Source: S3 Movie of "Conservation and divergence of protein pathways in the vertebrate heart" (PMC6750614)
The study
The authors compare heart proteins of pig, mouse and two frogs, then test Kcp, a secreted cysteine-rich protein that modulates BMP and TGF-beta signalling, by making TALEN mutations in Xenopus laevis.

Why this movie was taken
It is one of several ultrasound recordings of mutant and control froglets. The caption gives a living, sedated Stage 64 froglet with both Kcp copies mutated (exon 2 deletion, early stop codon), as an independent replicate. The on-screen label is KCP-F1.3; the S3 and S4 captions have identical genotype wording, so genotype rests on the caption. Single panel: greyscale is ultrasound echo; red to yellow is the Doppler blood-flow signal, shown with an outlined box. Caption orientation: dorsal top, ventral bottom. Depth ruler at right in mm (1 to 8). Printed frequency is 40 MHz (Methods say 30 MHz). Traces below carry BPM and RR readouts. The counter runs 1 to 100; the frame interval is not given.

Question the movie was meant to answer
Where and when is Doppler blood-flow signal seen in this animal, and how does it change over time?

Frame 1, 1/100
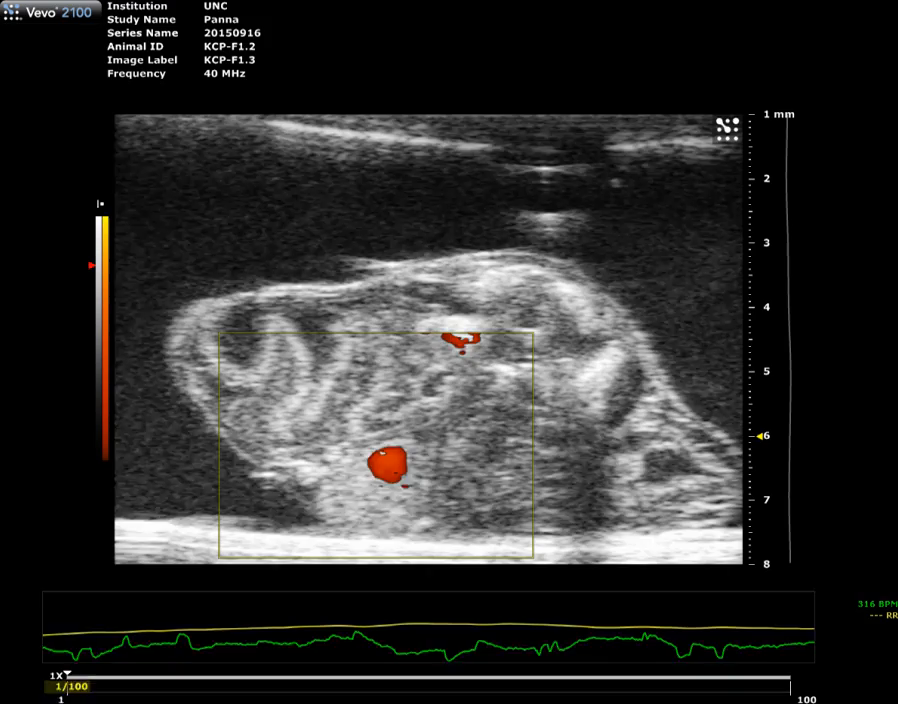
A Stage 64 froglet, near the end of metamorphosis, drives its circulation with a ventral heart. In frogs, two atria fill one ventricle, which ejects through a valved outflow tract into arches feeding head, body, and lungs and skin. Valves keep that flow one-way, and they form from endocardial cushions under BMP and TGF-beta signalling. Kcp modulates those signals from outside the cell, so losing both copies, as the caption states here, could disturb valves and the flow through them. The recording tests when and where blood moves in the living mutant.

At this instant blood is moving strongly enough to detect at a compact, rounded site deep in the ventral body, about 6.5 mm on the ruler and roughly 0.6 mm across. This is probably a heart chamber or the outflow tract, though the greyscale shows no clear chamber wall or valve. A smaller, ragged signal lies dorsally near 4.5 mm, clipped by the Doppler box under a strong reflector; it could be a dorsal vessel or tissue motion. Flow outside the box is not sampled, and one frame cannot assign systole or diastole. The trace lacks a clear repeating heartbeat, so I would not trust 316 BPM as the heart rate.

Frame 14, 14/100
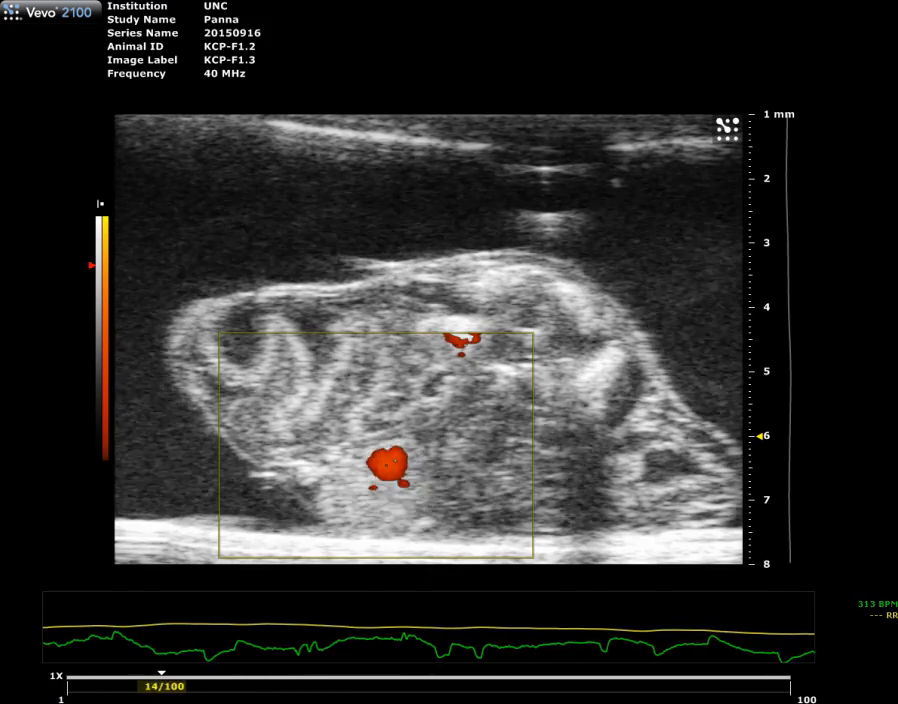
Blood flow at the ventral site rises and falls while its core stays in place, as expected if a beating heart is driving it. From the compact start, a second lobe joined the first by clock 3, and detectable flow was greatest at 4, reaching about 7 mm. It was withdrawing by 5 and was down to a small core by 6 to 10. Separate patches returned beneath the core at 11, and by 14 the core was broad again with only small remnants below. That is probably one complete pulse and the start of the next. Blood in the deeper part probably crosses the detection threshold only in the faster phases of each beat, though filling and ejection cannot be told apart. The single-hue scale shows no flow direction, so this is not evidence of valve leak.

The dorsal signal barely changes, which favours reflector-related artefact or steady flow over a pulsing artery. The echo-rich tissue around and ventral to the core does change through the pulse, about three times as much as the gut above it, so this tissue is probably the moving heart itself. No valve or open chamber is resolved.

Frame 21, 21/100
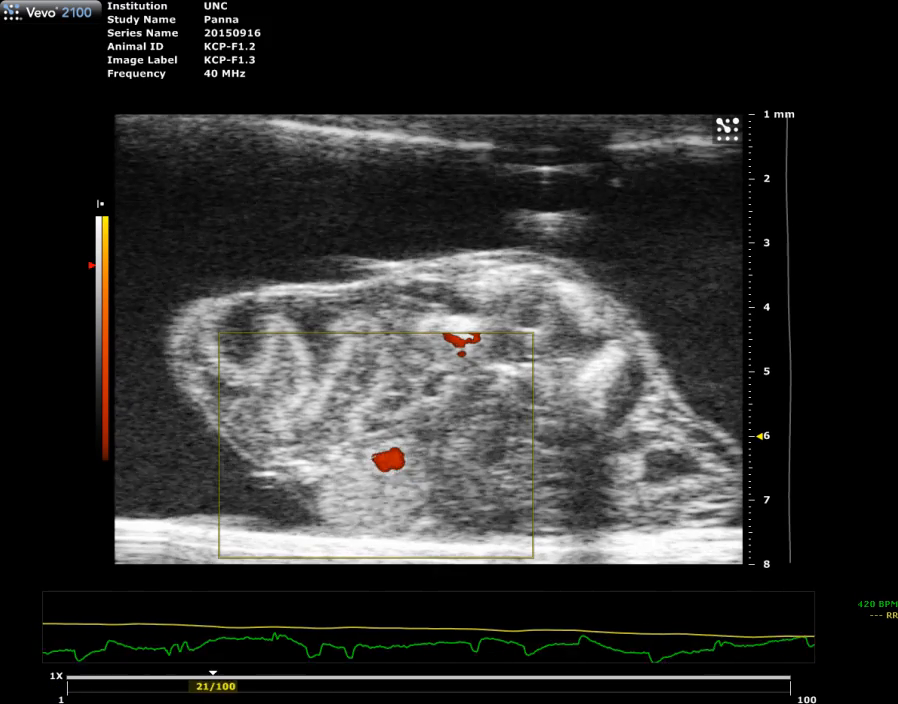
The heart has now driven a second full pulse through the ventral site, so the rise and fall of flow there repeats. Detectable flow joined the patches below the core at clock 15, lengthened ventrally to about 7 mm at 16, broke into a core and a detached deep patch at 17, and shrank to a small dorsal core by 20 to 21. It reached about as deep as the first pulse.

The two peaks, near clocks 3 and 16, are about 13 frames apart, though without a frame interval that gives no heart rate. The echo-rich tissue around the core moves at the same pace: its texture differs most from itself half a beat later and returns closest to its earlier state after 13 frames, while gut and neighbouring tissue show no such return. This makes a beating heart the likely source of the pulse. The BPM readout jumps from 313 to 298 to 420 with no matching change in flow, which strengthens my distrust of it.

The core never vanishes between pulses. Slower blood probably keeps moving there, although wall motion or Doppler frame averaging could also sustain the signal. The dorsal signal does not follow the pulse.

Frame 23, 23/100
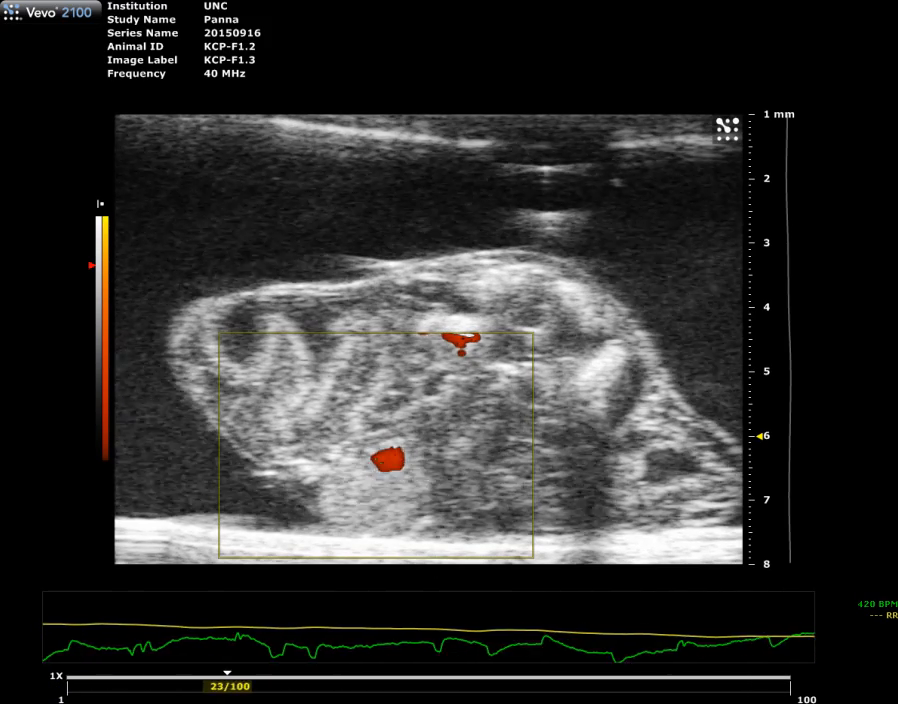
The heart is in the quiet part of its cycle, and blood at the ventral site stays detectable only in the small dorsal core, near 6.4 mm. The core holds its place and fills out very slightly from clock 21 to 23, a change too small to call the start of a new pulse, and no flow has returned to the deeper region.

This quiet phase falls 4 to 7 frames after the peak at clock 16, just as the one at clocks 7 to 10 followed the peak at 3. That match supports a regular cycle in which fast flow is brief and slow or undetectable flow fills much of the rest. If the rhythm holds, the deeper flow should return within the next several frames. Whether this pause is ventricular relaxation or the gap between other phases cannot be told without flow direction or resolved chambers.

The froglet shifts very slightly, by about 0.01 mm, from clock 21 to 23, and the dorsal signal enlarges a little as it does so, joining the speck beneath it. The signal therefore responds to a small change of position under its reflector rather than to the beat, which favours artefact.

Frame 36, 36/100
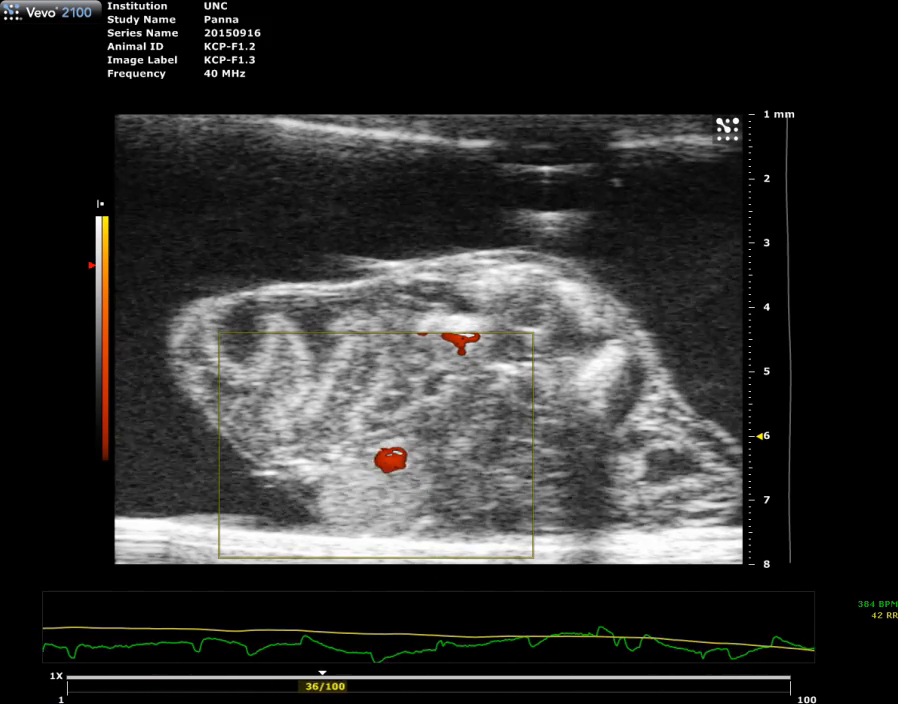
The heart drove a third pulse through the ventral site, as the earlier rhythm predicted. Blood first became detectable again as a small patch below the core at clock 24, with more by 26. These patches were gone at 28, when the core had swollen to about 6.7 mm. Joined flow then reached about 7 mm at 30 and 31, when the core also spread sideways to about 0.9 mm. At 32 the core stood apart from a deep patch near 6.8 mm, and from 33 to 36 only the small core was left.

This order (deep patches, broad core, joined flow, detached deep patch, small core) matches the second pulse about 14 frames later, and the pulse is as deep as the first two. Such repetition suggests that each beat accelerates blood along the same path. Detectable flow builds over several frames but falls away within about two, perhaps as ejection or filling ends abruptly. The brief loss of deep flow at 28 could mean that a small early movement precedes the main surge, or merely that deep blood hovers near detection.

The dorsal signal, slightly larger since the froglet's small shift, still ignores the beat.

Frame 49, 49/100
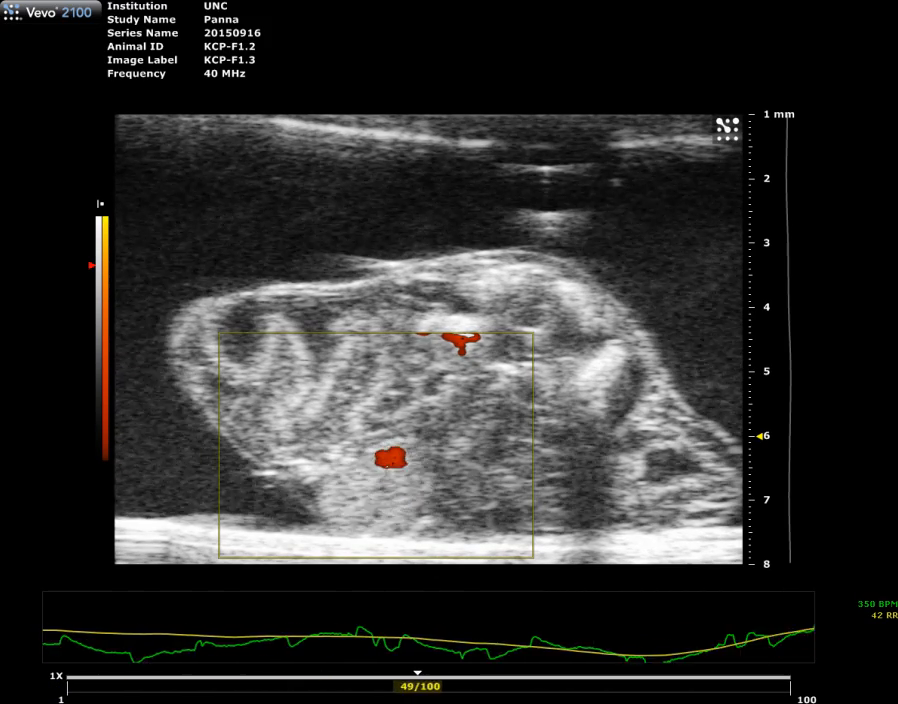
The heart drives a fourth pulse through the ventral site, again on schedule. Blood first becomes detectable below the core as a trace at clock 37 and a clear patch at 38, 13 to 14 frames after the patch at 24, which itself came 13 after those at 11. The patches last to 40 and are gone at 41, while the core broadens. Joined flow reaches about 7 mm at 43, a detached deep patch trails it at 44, flow is a broad oval ending near 6.8 mm at 45, and the core is small again at 47 to 49. Such steady spacing points to a regular rhythm in this mutant, at least over four beats.

Deep flow disappears before the surge at 41 to 42, as it did at 28. Two beats in a row make it more likely that blood moves in two steps, a brief early movement and then the main pulse, although flow near the detection threshold could still explain the patches. A detached deep patch also trails the surge, as at 17 and 32. Flow still builds more slowly than it collapses, but this cannot separate filling from ejection.

The dorsal signal remains out of step.

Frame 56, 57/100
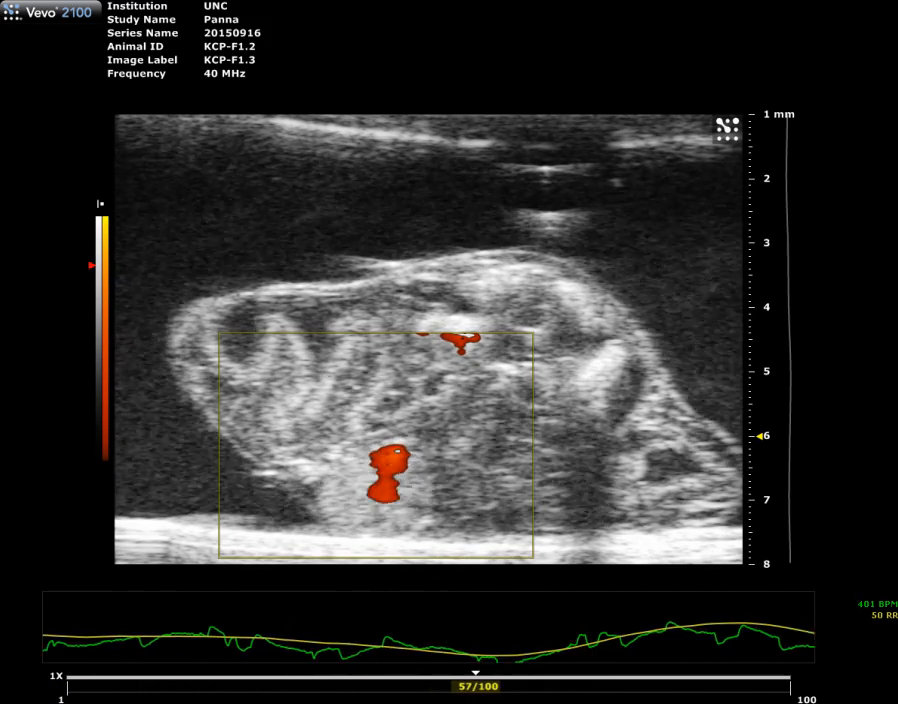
The heart is driving a fifth pulse through the ventral site, and the rhythm holds. Blood first becomes detectable below the core as a small patch at clock 51, again 13 to 14 counts after the last such onset. The core swells into a broad round area by 54 to 55, extends ventrally at 56, and by 57 meets a second lobe reaching about 7 mm. Full-depth flow at 3, 16, 30, 43 and now 57 fits a beat every 13 to 14 counts, although this pulse may still be building.

The deep patch is essentially gone at 55 before joined flow arrives, the third successive beat with this gap. That supports an early movement of blood separate from the main surge. The narrow waist between the lobes, near 6.7 mm, recalls clocks 3 and 30. It could mark two connected compartments or a slower stretch of one stream, and the greyscale resolves no lumen or valve to decide.

The BPM readout climbs from 350 to 401 while pulse spacing stays steady, so it still does not track this heart. The dorsal signal is unchanged.

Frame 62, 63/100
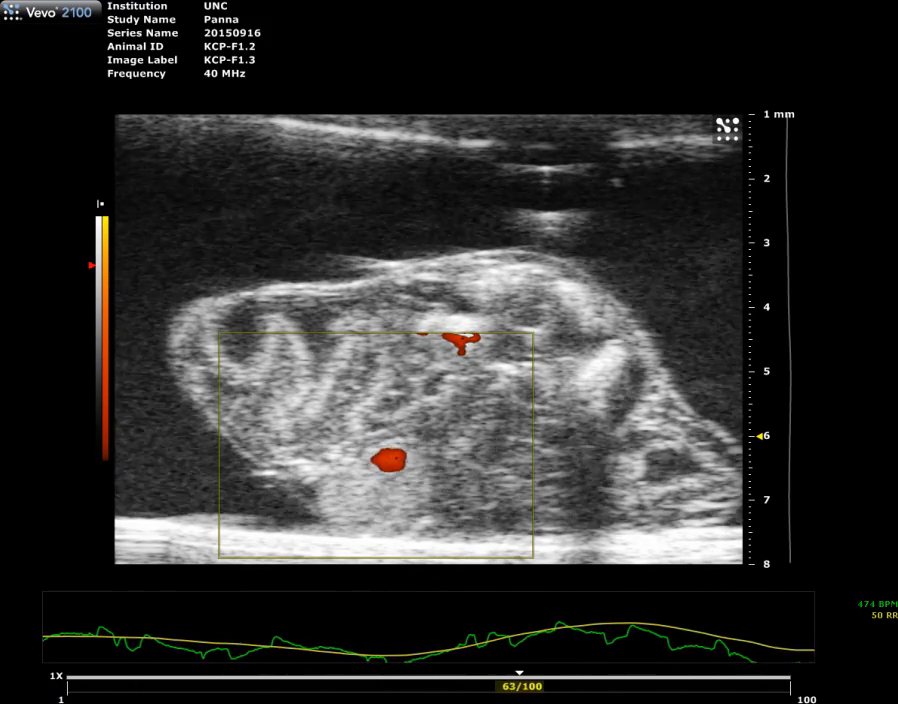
The heart finishes its fifth pulse and returns to the quiet part of its cycle. Flow still reaches about 7 mm at clock 58, but the deeper lobe has narrowed to a stalk while the core is at its broadest. By 59 only a short, thin tail remains, and from 60 to 63 blood is detectable only in the compact core near 6.4 mm. The peak therefore fell at about 57 to 58, so the pulse I thought might still be building was nearly complete.

The deeper flow fades just before the core shrinks. Blood may be passing between two connected regions, or deeper blood may simply slow below detection first; without flow direction these cannot be separated. The tapering stalk slightly favours one continuous stream.

Small cores at about 34, 47 and now 60 keep the 13-count spacing, so the mutant's rhythm remains regular. The BPM readout meanwhile climbs to 474, and the dorsal signal stays unchanged.

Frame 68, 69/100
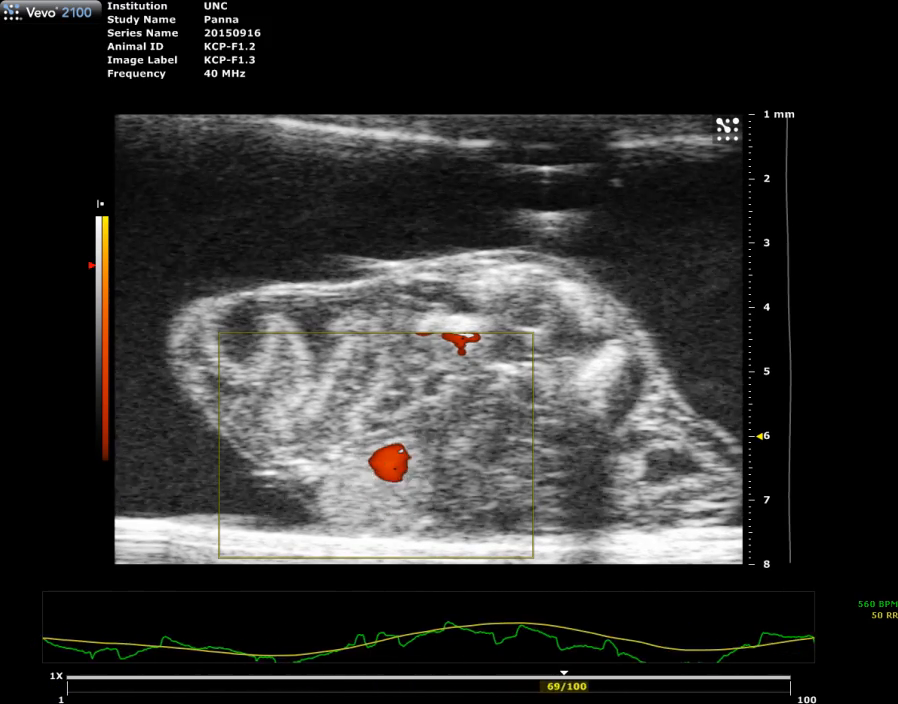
The heart is launching a sixth pulse, and it again moves blood in two steps. Blood first becomes detectable below the core as a speck at clock 65, then as two separate patches near 6.8 and 7 mm at 66. These shrink at 67 and are gone at 68 and 69, while the core keeps swelling, from roughly 0.35 mm tall at 63 to about 0.6 mm at 69.

The deep flow therefore fades as the core's flow grows, as it did at 28, 41 and 55 in the three beats before. So regular a gap weakens the view that the deep patches merely hover near detection: a brief early movement of blood probably precedes the main surge. In vertebrate hearts generally, the atria contract before the ventricle [PMC3439475], so atrial contraction is one candidate. Without flow direction or resolved chambers that is a guess.

Onset comes about 14 counts after the last, so the mutant's rhythm holds while the BPM readout climbs to 560. Full-depth flow has not yet returned, and the dorsal signal is unchanged.

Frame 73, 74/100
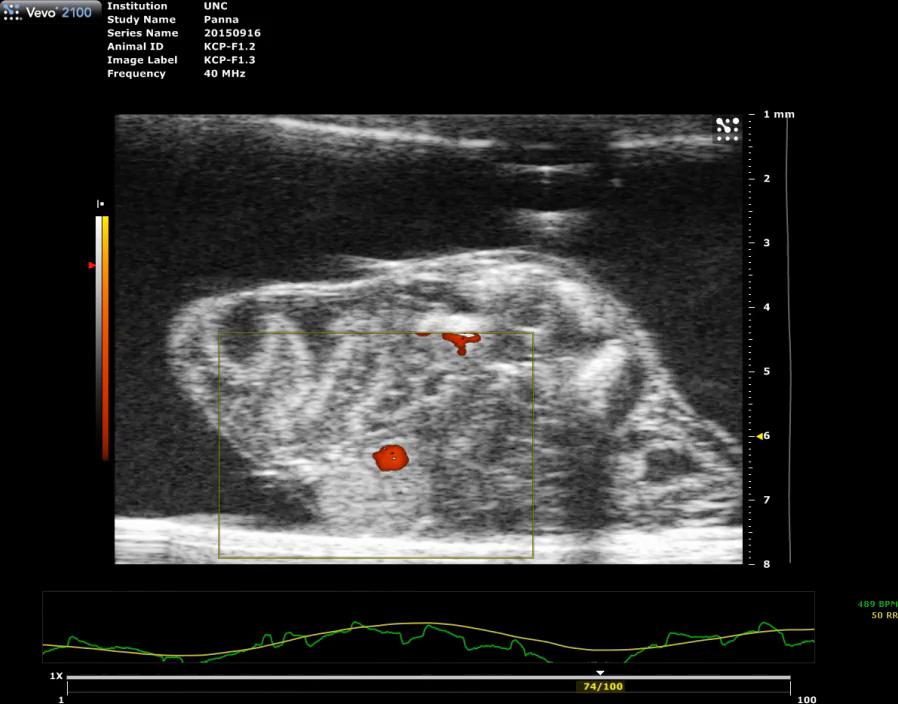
The heart completes its sixth pulse and returns to its quiet phase. After the two-count gap in deep flow, blood becomes detectable as one continuous body from the core to about 7 mm at clock 70. Flow then retreats toward the core: a detached deep patch remains at 71, a short tail to about 6.8 mm at 72, and only specks at 73. By 74 the core alone persists, about 0.4 mm tall.

The joined surge after the early patches supports two steps in this beat, a brief deep movement and then the main pulse. Atrial then ventricular contraction could produce that order, but chamber identity and flow direction remain unknown.

Full-depth flow at 3, 16, 30, 43, 57 and 70 averages about 13.4 counts per beat, so this mutant's rhythm stays regular. The BPM readout drops from 560 to 489 without a matching change, and the dorsal signal again ignores the pulse.

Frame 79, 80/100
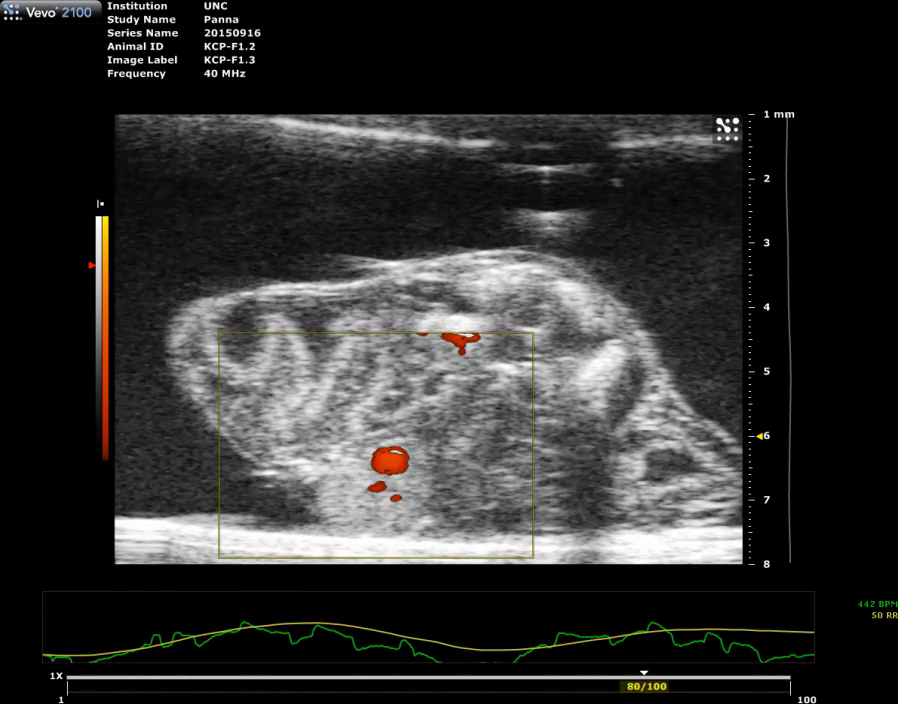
The heart rests through the end of its quiet phase, then begins a seventh beat in the same deep region as before. From clock 75 to 78 blood is detectable at the ventral site only in the core, which holds at about 0.4 mm tall. At 79 flow appears below it as a patch near 6.8 mm and a speck near 7 mm. By 80 the speck has grown and the core is slightly taller.

The deep flow starts while the core has barely enlarged, so it is not simply the core's flow spreading downward. The two patches sit where they did at 66, which suggests that blood is set moving early at the same sites, perhaps by atrial contraction. If the two-step pattern is real, they should fade before the joined surge.

Onsets at 11, 24, 38, 51, 65 and 79 average 13.6 counts, matching the spacing of the peaks, so the mutant's rhythm stays regular. The dorsal signal again ignores it.

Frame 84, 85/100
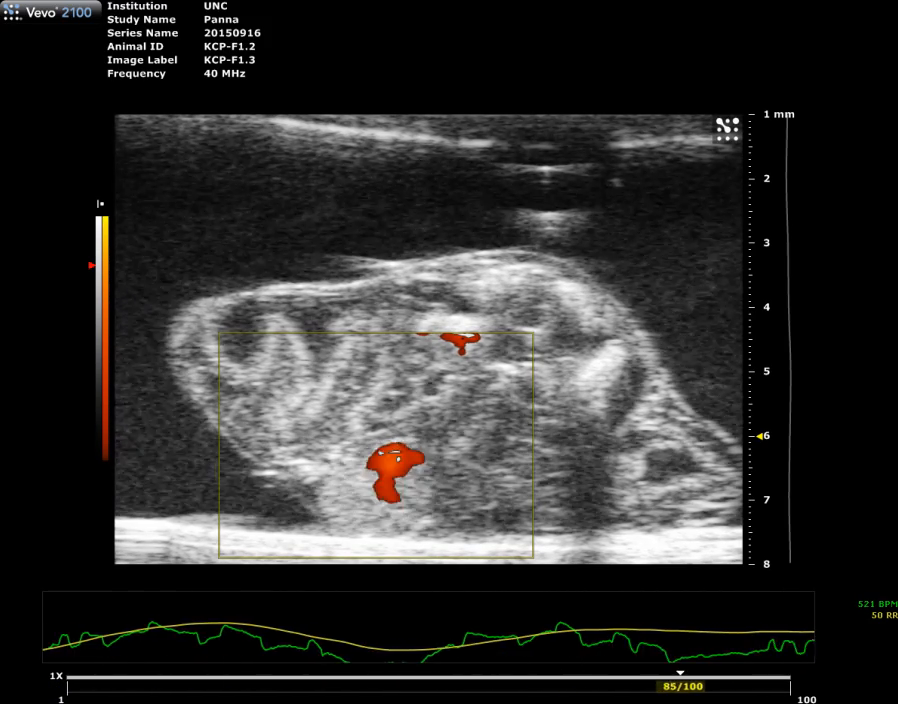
The heart delivers the main surge of its seventh beat, and the early deep flow fades first, as the two-step idea predicted. Of the two patches below the core, only a small one remains at clock 81 and none at 82, while the core keeps growing. The core then lengthens ventrally at 83 and joins a lobe reaching about 7 mm at 84. By 85 flow still reaches that depth, and the core has spread sideways to roughly 0.9 mm.

Seeing this order in consecutive beats makes chance flicker at the detection threshold a weaker explanation. A brief first movement followed by a stronger one fits atrial then ventricular contraction, though chamber identity and flow direction remain unproven.

The broad core above a tapering lobe resembles clock 58, so this beat is probably near its peak. Full-depth flow returns about 14 counts after 70, so the mutant's rhythm remains regular. The dorsal signal again does not follow the pulse.

